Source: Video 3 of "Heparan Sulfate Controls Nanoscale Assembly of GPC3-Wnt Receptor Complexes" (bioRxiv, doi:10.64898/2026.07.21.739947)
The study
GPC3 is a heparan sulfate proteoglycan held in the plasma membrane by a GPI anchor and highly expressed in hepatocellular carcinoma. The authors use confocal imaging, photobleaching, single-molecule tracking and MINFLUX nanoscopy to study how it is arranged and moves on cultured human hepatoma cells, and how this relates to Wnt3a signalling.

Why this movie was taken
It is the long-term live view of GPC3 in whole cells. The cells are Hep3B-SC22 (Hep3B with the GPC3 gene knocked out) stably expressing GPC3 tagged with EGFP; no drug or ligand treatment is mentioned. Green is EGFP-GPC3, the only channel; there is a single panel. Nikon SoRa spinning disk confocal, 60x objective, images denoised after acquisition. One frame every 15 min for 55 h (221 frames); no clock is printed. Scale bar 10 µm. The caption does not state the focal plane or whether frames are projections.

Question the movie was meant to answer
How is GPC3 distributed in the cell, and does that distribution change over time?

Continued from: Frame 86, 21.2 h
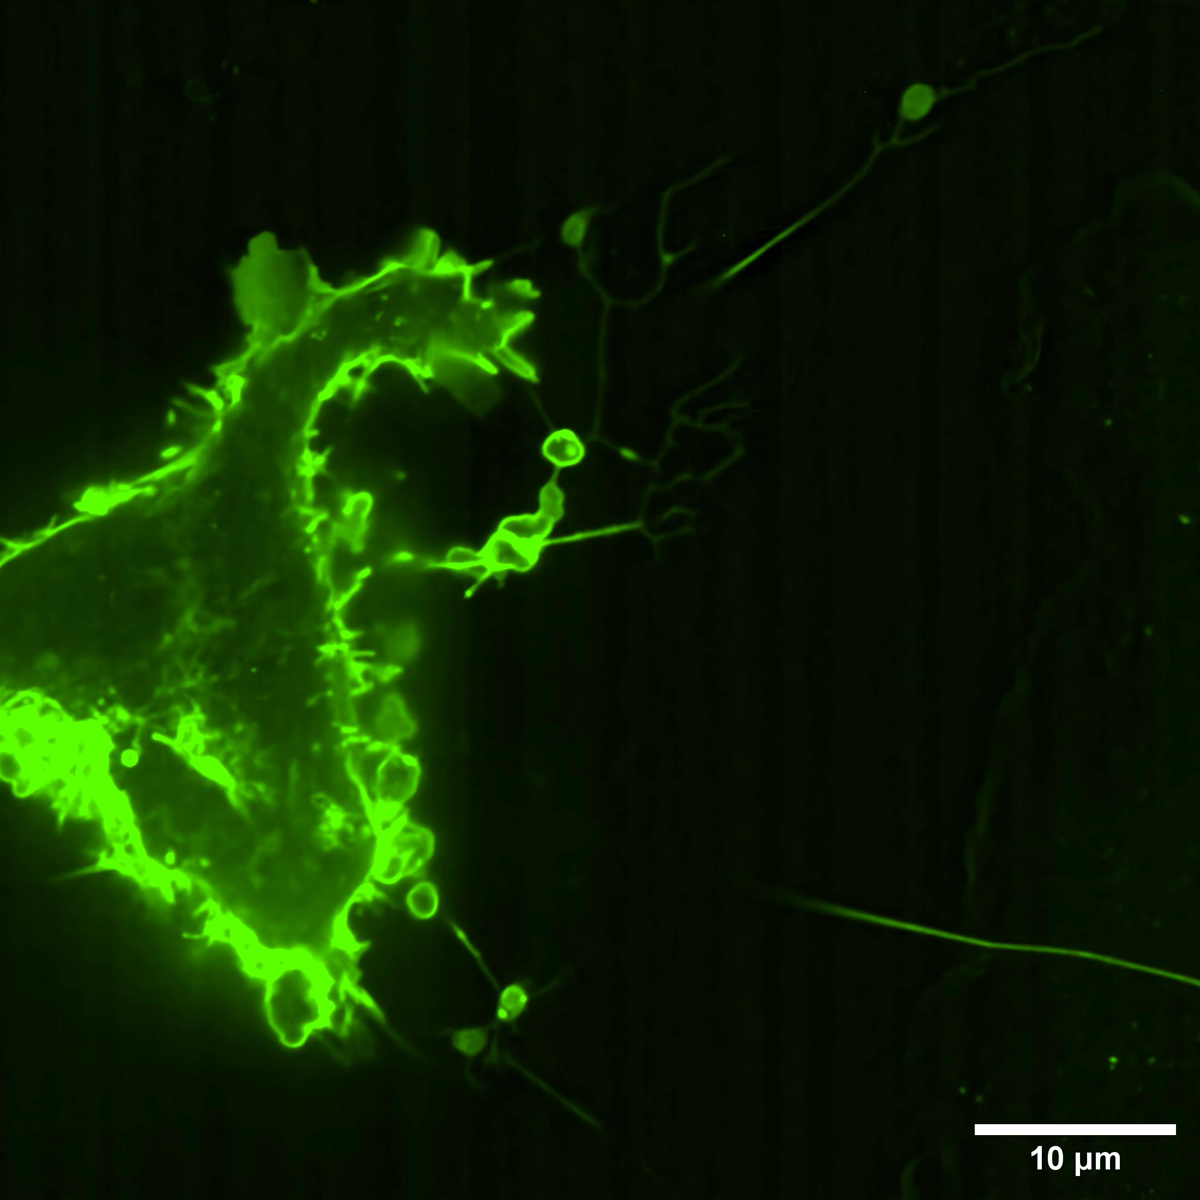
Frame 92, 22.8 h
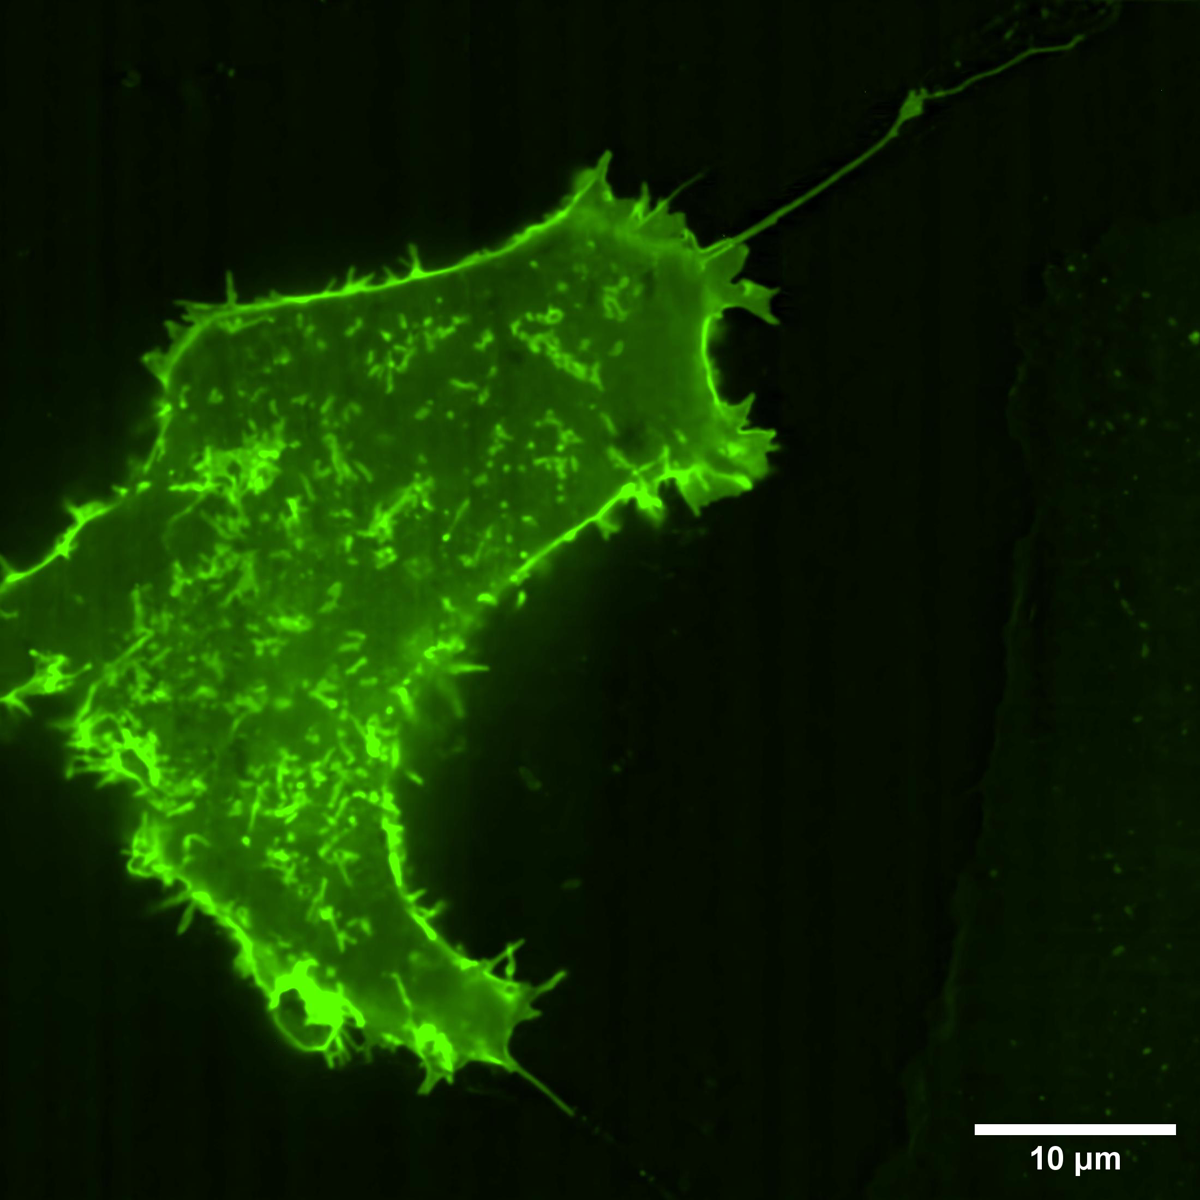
The cell finishes re-spreading by advancing over the GPC3-coated retraction fibres it left while rounded. Below the upper arm, a sheet partly encloses the bay by 21.5 h and fills it by 21.8 h, covering fibres and their round bodies; whether the cell fuses with them, internalises them or simply overlies them is unresolved. A second arm pushes about 10 µm along fibres at the lower end by 22.0 h. Most blebs are gone, though one GPC3-lined ring there persists, too long-lived for a typical bleb.

The upper margin then forms two spiky corners joined by a tense concave edge. One meets the long fibre, whose migrasome-like body shrinks into a small spindle by 22.8 h, perhaps because tension draws out its membrane.

A straight strand reaches in from beyond the faint neighbour, its free end in the gap at 21.2 and 21.5 h. At 21.8 h it spans over 35 µm to the lower margin, and by 22.0 h it is gone. It is far brighter than the neighbour it crosses, so it probably belongs to another GPC3-rich cell out of view.

GPC3-bearing rods are faint at 21.8 h but abundant by 22.8 h. Microvilli and folds probably rebuild, although flattening could also bring the upper surface into focus.

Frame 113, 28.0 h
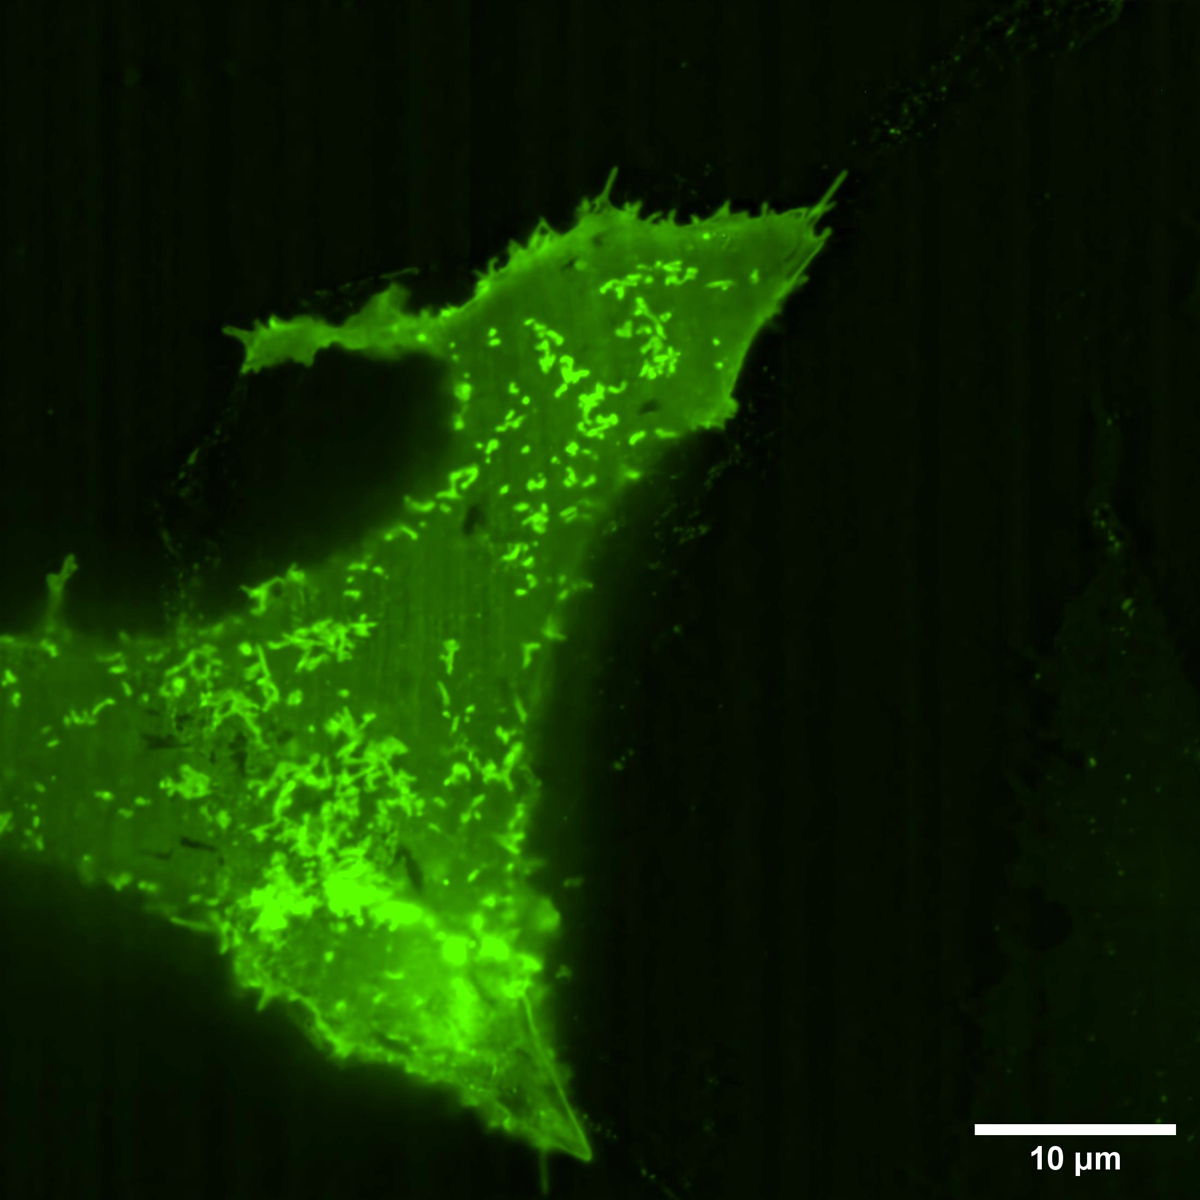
The cell settles into its re-spread shape and then polarises again. From 23.0 h, GPC3-bearing rods cover the surface evenly and densely. The cell's bright rim vanishes in that same frame, so a focus shift toward the substrate probably adds to the rebuilding of microvilli and folds. By 28.0 h the rods gather into chains and patches, with a sparse zone where the middle narrows. Diffuse GPC3 persists there, so again it is the folds that leave. Between 23.5 and 25.5 h the visible cell carries only about 60% of the GPC3 signal it had just before rounding, on about 80% of the area. Sharing with a sister would do this, but so could the part lying out of view.

The lower crescent fills in by 26.2 h, advancing that concave edge about 6 µm. From 26.8 h the opposite flank collapses by more than 10 µm, leaving a thin arm; a ruffle-like fold flares on this retreating margin at 27.0 h. GPC3-positive specks trace the abandoned outline, so the cell again leaves membrane behind. The long fibre likewise disappears by 26.2 h as the nearby corner advances, leaving dotted fragments.

Dark streaks are back by 23.0 h, and some lengthen toward 28.0 h, as expected of reassembled adhesions. The lower GPC3-lined ring became a compact patch and dispersed by 25.5 h. From 27.5 h a broad GPC3-rich mass covers that end, either new ruffling or a taller cell body.

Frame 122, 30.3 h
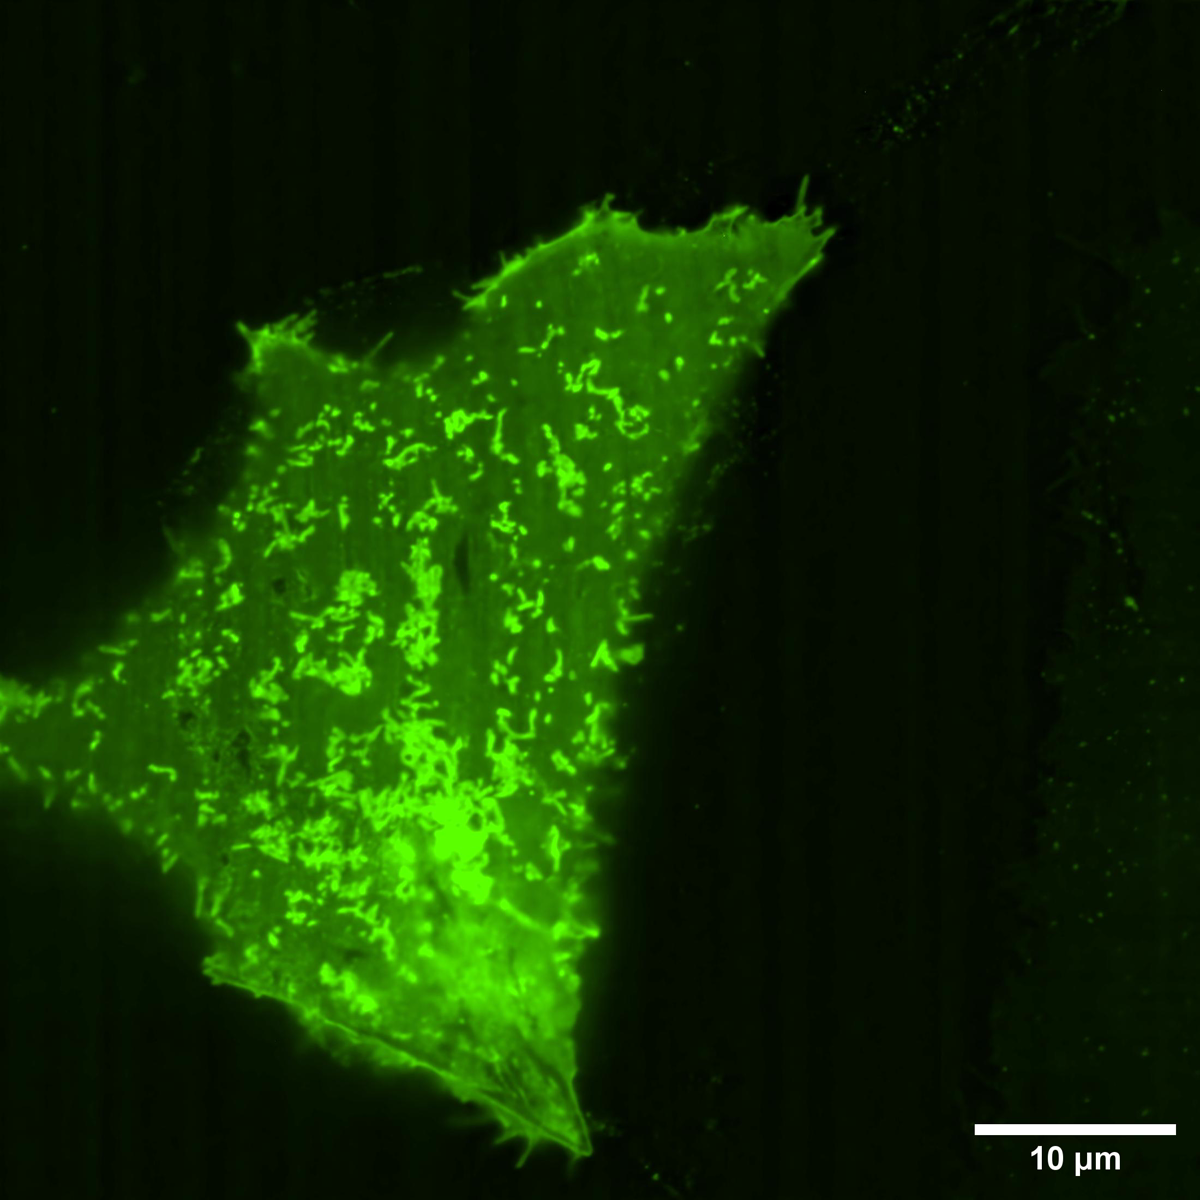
The cell re-spreads into its narrowed middle, reversing the earlier collapse, while its GPC3 surface expands with it. From 28.8 h the upper concave edge advances toward the thin arm, and by 30.0 h it has filled the bay; the arm's tip barely moves and becomes a spiky corner. As before, a retained adhesion probably supplied the foothold. The opposite margin advances 3–5 µm, while the arm leaving the field narrows by about half.

GPC3-bearing rods populate the refilled region and the formerly sparse middle. Dense mats of them form and loosen repeatedly at the wide end. The haze there persists for over two hours, favouring a tall cell body beneath shifting folds over ruffling alone.

The central dark streak holds, whereas several lower streaks are lost, suggesting selective adhesion turnover.

Nearby, a much fainter cell broadens, with GPC3-positive specks around its former tip. Its dimness probably reflects lower EGFP-GPC3 expression.

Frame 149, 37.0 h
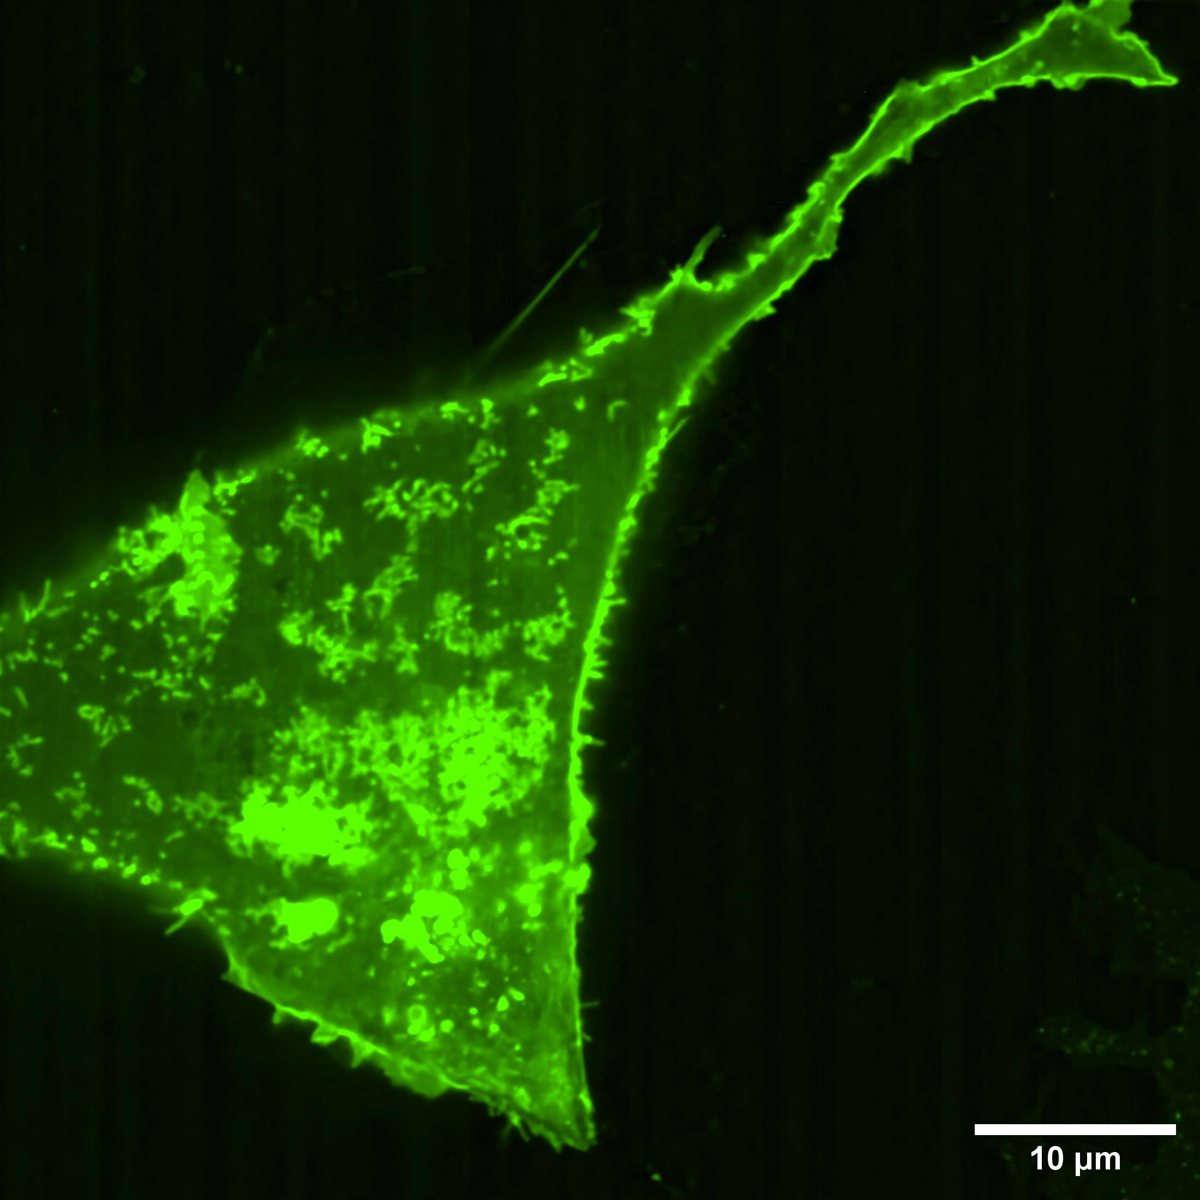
The cell polarises by growing one long process from its upper corner. That corner probes with short spikes but barely moves until 34.2 h, then extends about 16 µm within half an hour, near 0.5 µm per minute; at 37.0 h its end broadens into a flat fan, probably exploring for new adhesions. The process follows a line of GPC3-positive specks already lying there, so deposited membrane or associated matrix may have guided it. GPC3 covers the process, which carries few rods.

The opposite arm had already widened by 31.5 h. Between 36.0 and 37.0 h the two corners of the upper margin withdraw into a taut edge, and a straight GPC3-coated fibre still reaches one former corner, suggesting contraction released weaker contacts. The central dark streak is lost after 33.5 h. A new dark slit opens just inside the long concave margin from 34.0 h, reaches several micrometres and is gone by 37.0 h; it may be a tensed adhesion or a groove over an actin cable.

Behind the process, GPC3-rich folds gather into a mass about 8 µm long by 36.0 h, then loosen into a mesh with brighter clumps by 37.0 h. New round bodies at the lower end could be blebs, small ruffles or vesicles. The faint neighbour retreats.

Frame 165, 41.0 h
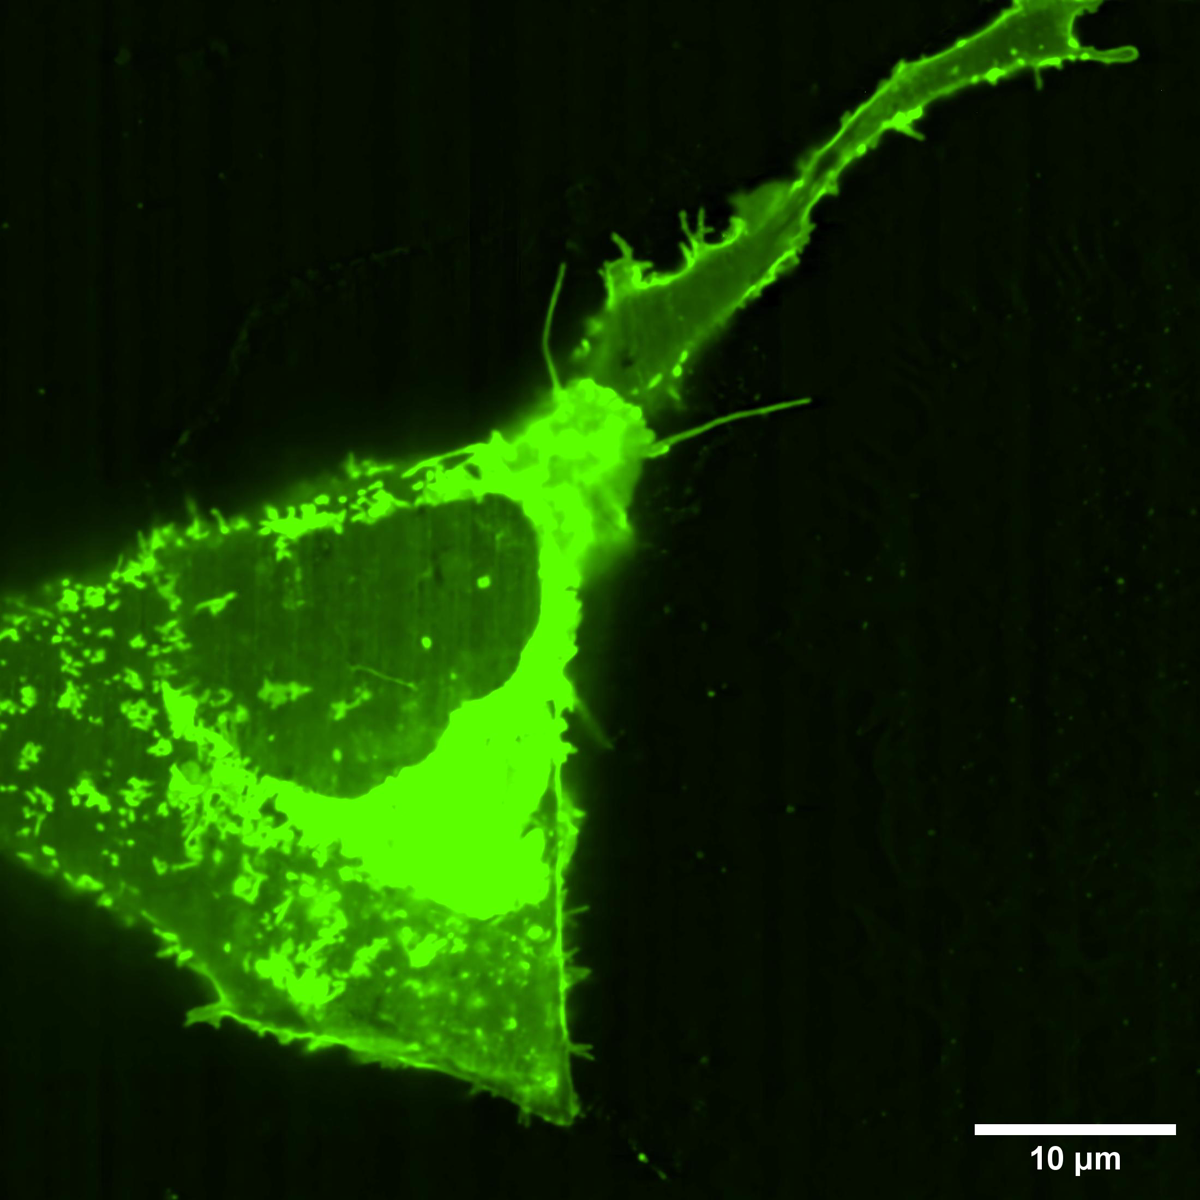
The cell folds its surface in repeated large bouts that pile GPC3-rich membrane up in one place after another. At 37.2 h a mass more than 10 µm across rises at the process base beside an area cleared of rods, then shrinks by 37.5 h. A round patch about 10 µm across nearby at 38.2 h is gone by 39.0 h. Another, about 9 by 10 µm, covers the trailing margin at 39.5 h, and a smaller ring follows there at 39.8 h and disappears by 40.2 h. These lifetimes are typical of dorsal ruffles.

By 41.0 h a saturated GPC3-rich crescent borders a smooth area about 18 by 15 µm. It was absent at 40.8 h. A circular ruffle that swept rods aside explains its rise within 15 minutes better than a slow change in cell height or nuclear position. Diffuse GPC3 persists in the clearing, so folds left without emptying the membrane of protein.

The folded mass reaches the process base, where two long fibres project, and hides whether body and process remain fully continuous. The process keeps its far attachment, though its terminal fan shrinks to a blunt finger. The round bodies near the lower end mostly disappear by 39.8 h; their fate is unclear.

